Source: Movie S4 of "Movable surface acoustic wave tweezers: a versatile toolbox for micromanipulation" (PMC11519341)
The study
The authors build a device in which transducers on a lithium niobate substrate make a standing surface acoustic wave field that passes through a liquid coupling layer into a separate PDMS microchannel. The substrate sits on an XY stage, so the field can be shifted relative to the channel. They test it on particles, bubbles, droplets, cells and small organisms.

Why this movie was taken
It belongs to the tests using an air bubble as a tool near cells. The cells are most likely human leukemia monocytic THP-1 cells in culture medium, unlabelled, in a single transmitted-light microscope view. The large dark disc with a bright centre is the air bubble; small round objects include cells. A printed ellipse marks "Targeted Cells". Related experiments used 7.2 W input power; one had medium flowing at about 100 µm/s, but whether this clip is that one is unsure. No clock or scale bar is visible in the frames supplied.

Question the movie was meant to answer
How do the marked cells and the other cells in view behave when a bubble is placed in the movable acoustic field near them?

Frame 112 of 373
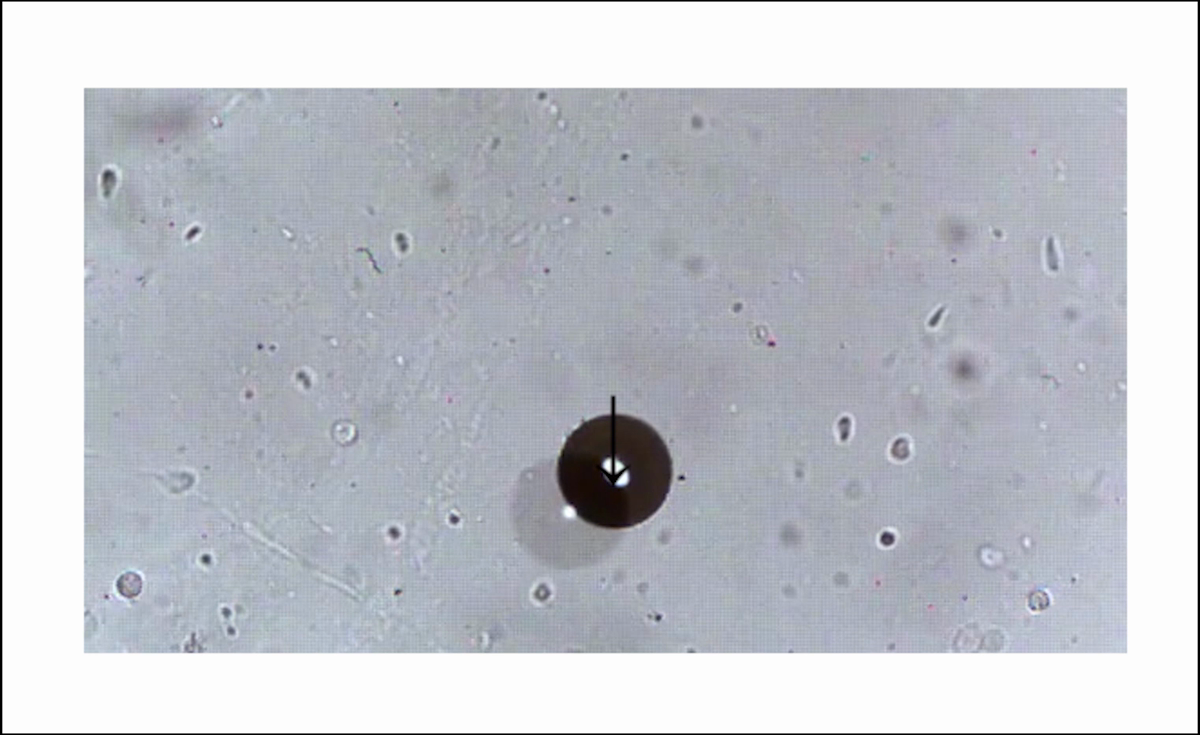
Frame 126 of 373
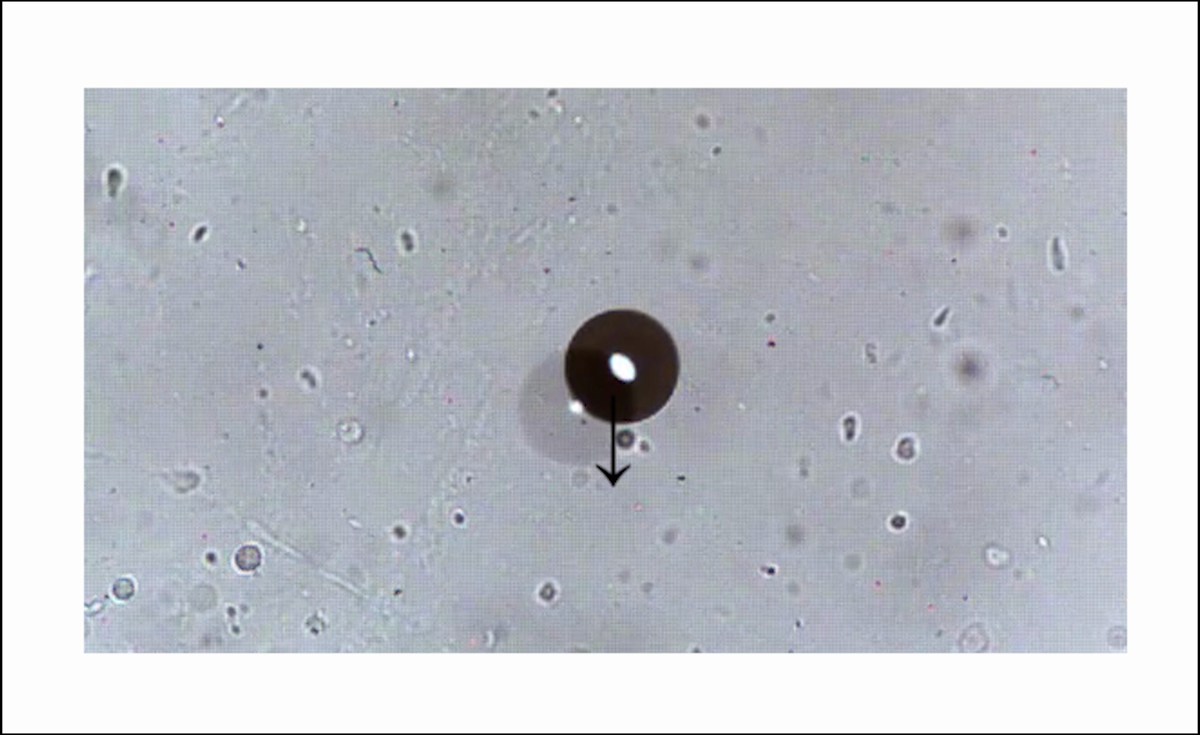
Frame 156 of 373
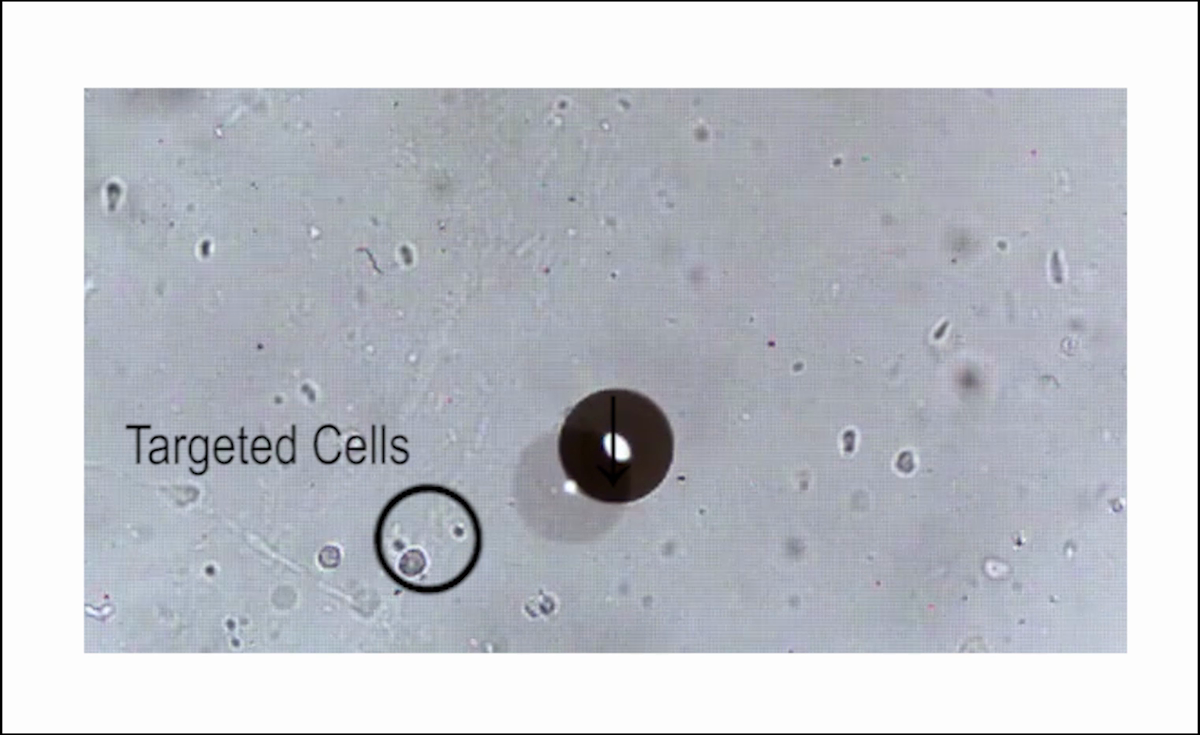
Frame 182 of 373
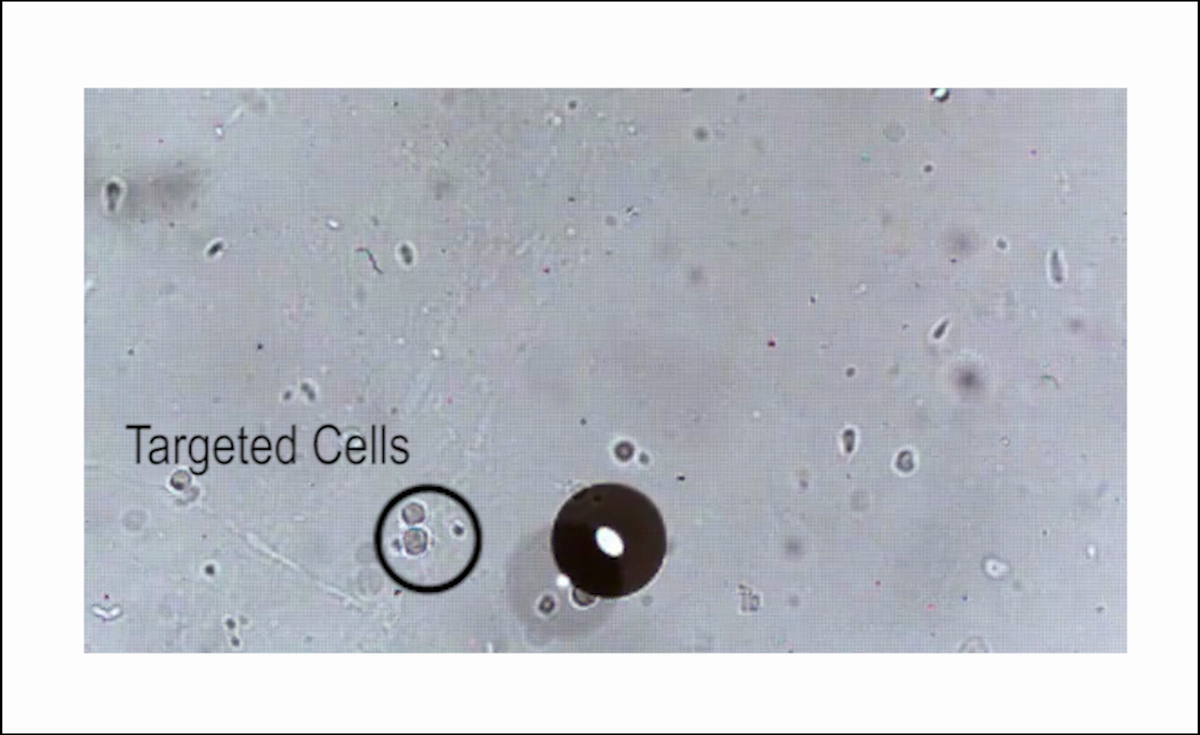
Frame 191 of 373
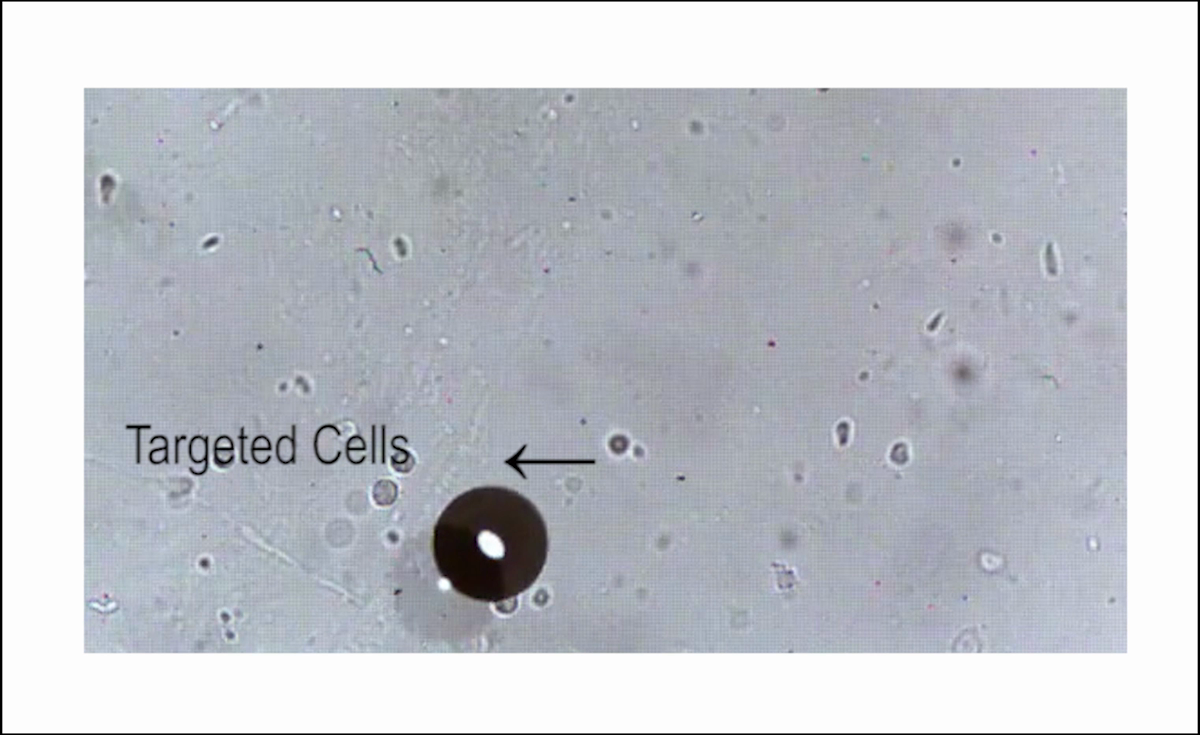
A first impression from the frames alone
An out-of-focus smudge moves in step with the bubble and may mark the position of the movable acoustic substrate. The frames show a blurred patch that enters, shifts, stops and leaves the view whenever the bubble makes the matching move. It is visible at 75-115 and gone when the bubble retreats at 125-144. It returns by 164-184 and leaves when the bubble goes upstream at 191. It reappears at 241, travels downstream to 273 and comes back upstream by 333. Its spacing to the bubble stays nearly constant while settled bodies stay put. It is therefore not channel debris or a drifting cell. The notes do not use it. Inference: it is probably a mark on the stage-carried substrate, seen out of focus. If so, it is a built-in readout of field position. The fast steps at 241-263 would then be stage steps, not flow or bubble instability, which supports acoustic steering independently. The spacing looks slightly smaller during downstream travel than during upstream travel, as a lag in the trap would give, but this is near the reading error.

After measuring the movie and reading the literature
Blurred mark beneath channel tracks the moving sound device
A blurred three-lobed patch keeps a nearly constant distance from the acoustically carried bubble in this movie but not in a second one, so it is probably a blemish carried with the moving sound-generating chip under the channel, although no record of the stage position exists to prove it.

The device carries a bubble through a cell suspension by sliding a transducer chip beneath the channel. If something on the chip is visible, one can ask whether the bubble is steered by the chip rather than pushed by flow. What could not be tested comes first: there is no stage log and no refocusing, and a check of the mark against an electrode edge in Movie S3 failed. The mark's layer is therefore inferred.

The patch is real: a compact three-lobed blur, present and absent at the frames named. It follows the bubble in 3 of 3 visible intervals, 216 frames, with position r=0.998 along the channel and 0.978 across it, and step correlations of 0.94 and 0.90. One settled body stayed put along the channel; three other references were too poor to use. Inserted marks were recovered within 4 px in 95% of 112 trials.

A mark with the same lobe layout appears in 1 of 4 other movies, S3, beside a different bubble. The match is mainly visual; the score is modest and not specific for scale. In S3 the mark slides 178 px down while the bubble ends 33 px up. This excludes a reflection of the bubble, and also shows that constant spacing is not general. S1 and S5 show electrodes gliding under the channel. A blemish carried with the chip is the best reading, about 90%; a second trapped object is the main rival. The one fast run at 241-263 then coincides with chip motion, in favour of acoustic steering.

The hint of lag is partly borne out. The bubble trails by up to 27 px downstream and 15-17 px upstream, about half a frame, but the speed relation is strong only downstream (r=-0.88, against -0.30 upstream), and frame blending is not excluded. Resting offset drifts by 10-14 px, which limits the readout. The offset returns within about 15 px after 2 of 2 off-view gaps, suggesting one well throughout 69-370. In S3 it changes by about 120 and 210 px; well hops are possible but untested, and the first change is gradual.

Little of this is new. The paper states that traps move with the transducer and that targets follow with a delay, and Fig. 5b shows a bubble moved between visible electrodes. Fig. 5e, apparently this clip, plots no field position. Baudoin and colleagues put deliberate marks on their tweezers to show the trap. What remains is an unlabelled internal check that agrees with the intended behaviour.

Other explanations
1) Optical ghost or reflection of the bubble (about 0.02): the mark is lobed, not round, and its offset from the bubble changes by about 210 px in S3. 2) Second object trapped in the same field inside the channel (about 0.07): would also track in S4; against, similar layout in another preparation and strong blur while channel objects are sharp; not excluded by a depth measurement. 3) Debris on the channel, lens or camera (about 0.01): the keyhole body stays put in x (1 reference). 4) For the lag only: true trap lag (about 0.55) versus frame blending, compression or thresholding (about 0.45). The sign reverses with direction as drag predicts and the high-contrast bubble, not the faint mark, is late, but half a frame is near the limit and the upstream fit is weak (r=-0.30). 5) Rest-offset drift of 10-14 px: bubble shifting in its well, attached cells (area 9,680 to about 10,300 px), or wobble of the channel; not separated.

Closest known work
Nearest: PMC11519341 (source, opened): same device, transducer-carried trap, delay stated, electrodes visible. Left as new: a frame-by-frame chip readout in S4 from an unlabelled mark. PMC7447757 (opened in part): 'the position of the vortex core is spotted with four triangular marks' on the tweezers; same use of a visible fixed mark to show trap position; differs in deliberate marks, single-beam vortex, chamber moved by XY stage. PMC9605990 (opened in part): robot-carried acoustic end effector with tracked trajectory; differs in trap and readout. PMC8655078: listing only, drift correction without fiducials.

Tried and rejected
Two rods as static references matched poorly (NCC 0.46) and body R jittered by 5.4 px; only the keyhole is usable. First S3 tracking with the scaled S4 template lost the mark at 436-490 and 565-590; replaced by an S3-built template, not independently validated by injection. Rigidity test against the S3 electrode edge failed. The 115 px bubble jump at 44-50 cannot be assigned to a stage step or a well hop: the mark is out of view. Converting S3 slips to acoustic periods was dropped because the scale is uncertain. Frame rate was not available, so lag is in frames only.

